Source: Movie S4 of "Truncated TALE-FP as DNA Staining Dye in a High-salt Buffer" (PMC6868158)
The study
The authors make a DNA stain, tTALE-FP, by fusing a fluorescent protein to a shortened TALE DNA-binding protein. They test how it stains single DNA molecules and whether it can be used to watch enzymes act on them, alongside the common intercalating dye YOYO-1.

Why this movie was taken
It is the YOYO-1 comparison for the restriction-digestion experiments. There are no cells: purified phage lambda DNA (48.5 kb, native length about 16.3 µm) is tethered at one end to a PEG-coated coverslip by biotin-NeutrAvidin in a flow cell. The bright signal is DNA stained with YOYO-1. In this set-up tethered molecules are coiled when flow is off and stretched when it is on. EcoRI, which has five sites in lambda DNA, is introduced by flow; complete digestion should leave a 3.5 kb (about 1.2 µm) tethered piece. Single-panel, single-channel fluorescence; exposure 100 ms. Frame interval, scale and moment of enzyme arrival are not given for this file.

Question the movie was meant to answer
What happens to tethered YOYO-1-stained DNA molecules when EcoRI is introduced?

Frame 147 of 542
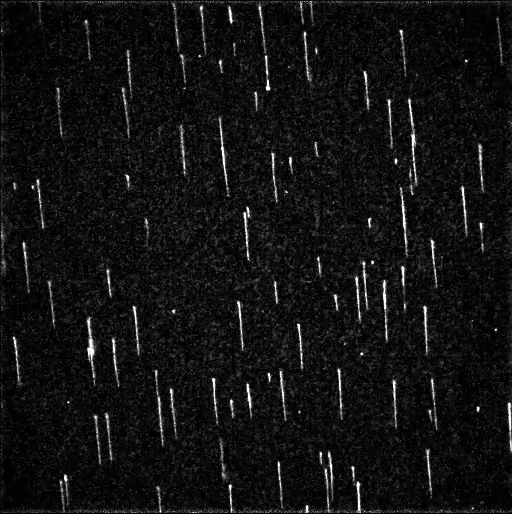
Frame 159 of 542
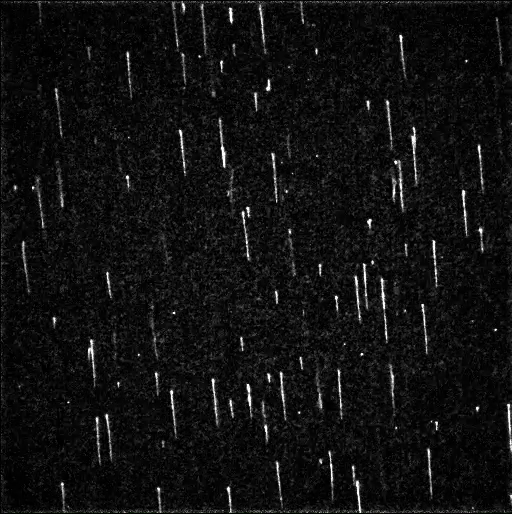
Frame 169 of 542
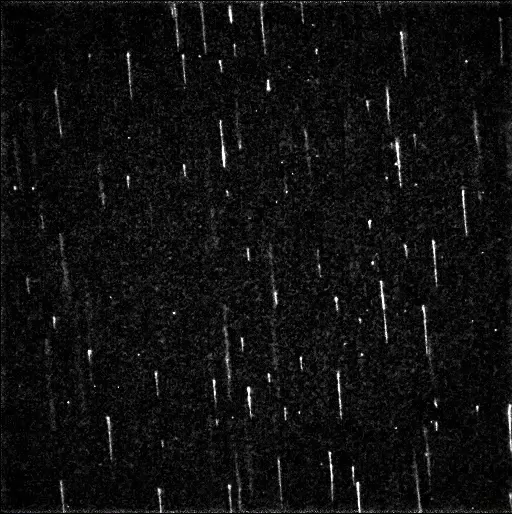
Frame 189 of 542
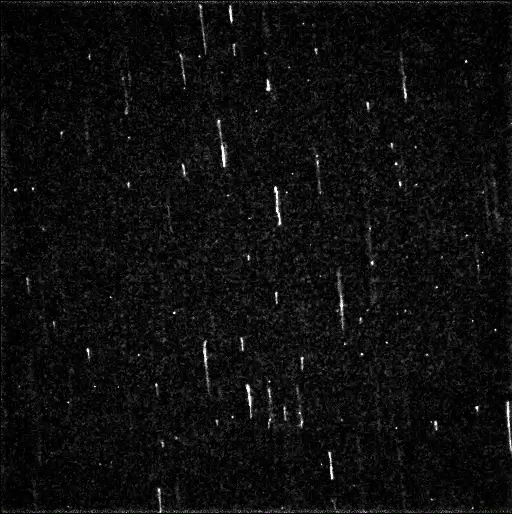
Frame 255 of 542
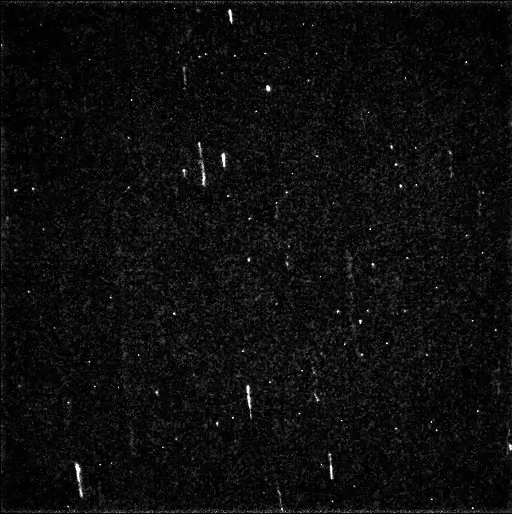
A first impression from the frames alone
Digestion pauses with about a quarter of the chain left, as if the EcoRI site nearest the tether were cut late. Seen: many chains drop from full length to about a quarter, few stop at a half or two fifths, and the quarter pieces can last. The example chain is a quarter-length remnant at frame 159, keeps that length at 166, 169, 182, 189, 197 and 212, and is a point by 227. Established: EcoRI sites lie about 7, 19, 35, 46 and 56% of the way from this tether. From memory, to be verified: older bulk digests of lambda found EcoRI sites cut at very different rates, with the site nearest the right end among the fastest. Inference: if the pause is the 19% site, the 7% site is being cut late here, the reverse of that bulk order. Possible causes are higher tension near the anchor, the PEG surface and slow near-wall flow limiting enzyme access, or YOYO-1 changing site preference. Blur lengthens short remnants, and chains passing directly to a point would be missed as pauses, so this is a lead rather than a rate measurement.

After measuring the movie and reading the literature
Quarter-length DNA pause marks the third cutting site
In 12 of 33 dye-coated DNA strands the cutting pauses at about a quarter of the length, but that length fits the third EcoRI site from the anchor and not the second, so the pause does not show late cutting next to the anchor; such late cutting is instead seen in the authors' companion movie with the protein stain.

The weak point first: I could not establish what the final points in S4 are. They are round and no longer along the flow than spots where no chain lay, and hold about half the light expected of a 3.5 kb piece. So S4 gives no rate for the site nearest the tether, and I withdraw my earlier claim that it is fastest there.

The observation stands. In 12 of 33 chains digestion stops at about a quarter of the length, 11 as the first drop. The stumps average 0.269 of full length and cluster more than random breakage would (window chosen afterwards). Seven of 12 last five or more distinct images; five last one. The reader's example holds from frame 159 to 226. The commonest outcome is different: 16 of 33 fall straight to a point.

The site assignment fails. A short tethered piece is stretched less than a whole chain, so 19% of the DNA cannot fill 27% of the length. XhoI's 31% piece reads 0.21-0.23 in 4 of 4 chains of S3. The authors' formula gives 0.29 for the 34.5% site and 0.13 for the 19% site, though it was anchored on tTALE-FP and overstates XhoI. Shorter levels exist below the quarter, and Figure 7C places this step nearest the 34.5% site. Against this, intensity falls between the two sites, and the S4 plateaus as a set do not beat chance against the ladder (p=0.16). I put the third site at about 88%.

The reader's idea fits the companion movie better. In S5, 13 of 19 full-length molecules reached the 19% piece and one then showed a clear step, its light halving, to the smallest piece; about 23 such cuts were expected at the pooled rate of the other sites. Allowing four ambiguous cuts still gives p about 1e-6 (hand-read times). A second set of 20 already-short molecules gave one more, so 2 of 39. The 'bunch of 3.5 kb' pieces named in the paper is therefore probably mostly 9.3 kb. This is one field. Surface access, tension, stain and sticking are untested.

Tests that need new experiments: tether the opposite end, size the released and remaining pieces on a gel, film YOYO-1 without enzyme, and run both stains at one enzyme dose.

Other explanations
1. Quarter = 19% site, so 7% site late in S4 (the reader's): about 7%. For: the 0.20 cumulative intensity. Against: S3 calibration, lower steps, Figure 7C.
2. Random YOYO-1 photobreakage: about 5% for the quarter. For: documented photocleavage (PMC4705684), the 0.79 plateau, the ladder test at p=0.16. Against: clustering p=0.0009.
3. For the 16 direct drops only: total loss of DNA with a leftover surface spot (the authors' 'entirely disappeared') versus a 3.5 kb piece. About even. The test run was inconclusive and leans slightly to loss: spots are round, 0.73 px along and 0.76 px across flow (28 tethers), no longer than 57 spots found where no stretched chain lay. Their intensity share is 0.03-0.04, half of the 7% expected. For a piece: 35 of 35 tethers keep a spot; direct and staged chains end alike (0.028 and 0.035, p=0.68), which both rivals allow; the 3.5 kb piece in S5 reads 0.043.
4. Unresolved double cuts between images: contributes to the direct drops; 5 of 12 quarter dwells are one image.
5. Repeated frames making a false pause: about 1%; the longest pauses span 10-16 distinct images.
6. For slow 7% cutting in S5: near-wall or PEG access, tension, tTALE-FP on the site, or sticking of the short piece. None separated.

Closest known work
Nearest, opened: PMC6868158 (the source). Same: tethered lambda, EcoRI, the same ladder in Figure 7C for one tTALE-FP molecule. Left as new: the same quarter level in 12 of 33 YOYO-1 chains, which the text denies in effect, and a count showing the tether-proximal site rarely cut in S5.
PMC4705684 (passages opened): same group; YOYO-1 photocleavage and lengthening of DNA; no EcoRI time course in the passages read.
PMC4557362 (passages opened): YOYO abolishes T7 polymerase exonuclease activity; no restriction enzyme in the passages read.
PMC12377632 (abstract only): tethered lambda in shear flow; no digestion.
PMC3799460 (abstract only): uneven YOYO staining.
Unequal EcoRI rates on lambda with the right-end site fastest (recalled: Thomas and Davis 1975) was not found in searches 18, 22, 26; unverified lead.

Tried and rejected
Claim that the 7% site is fastest in S4 (30 'cuts' in 33 chains): dropped, because it counts every point as 3.5 kb DNA and the spot test did not support that. Box-and-blur fits failed for very short stumps and for S3 (0.12-0.38); half-maximum lengths used instead. Automatic tip tracking drops out in dim chains. The ladder-distance test was not significant (p=0.16). In S5 the event times were read by hand, the 46% and 56% sites cannot be told apart well (all six long plateaus were scored as 56%), and two already-short molecules (1 and 10) stop at lengths off the ladder (27 -> 11, 22 -> 15 px). Late small losses in S5 molecules 1, 4 and 10 are ambiguous. Chain 31 (overlap) and chain 1 (0.79 plateau) were left out of the 33 first-drop counts; chains 0 and 23 share a track with a neighbour and were kept. Chains 6, 16, 27 and 31 shrink smoothly, unexplained.

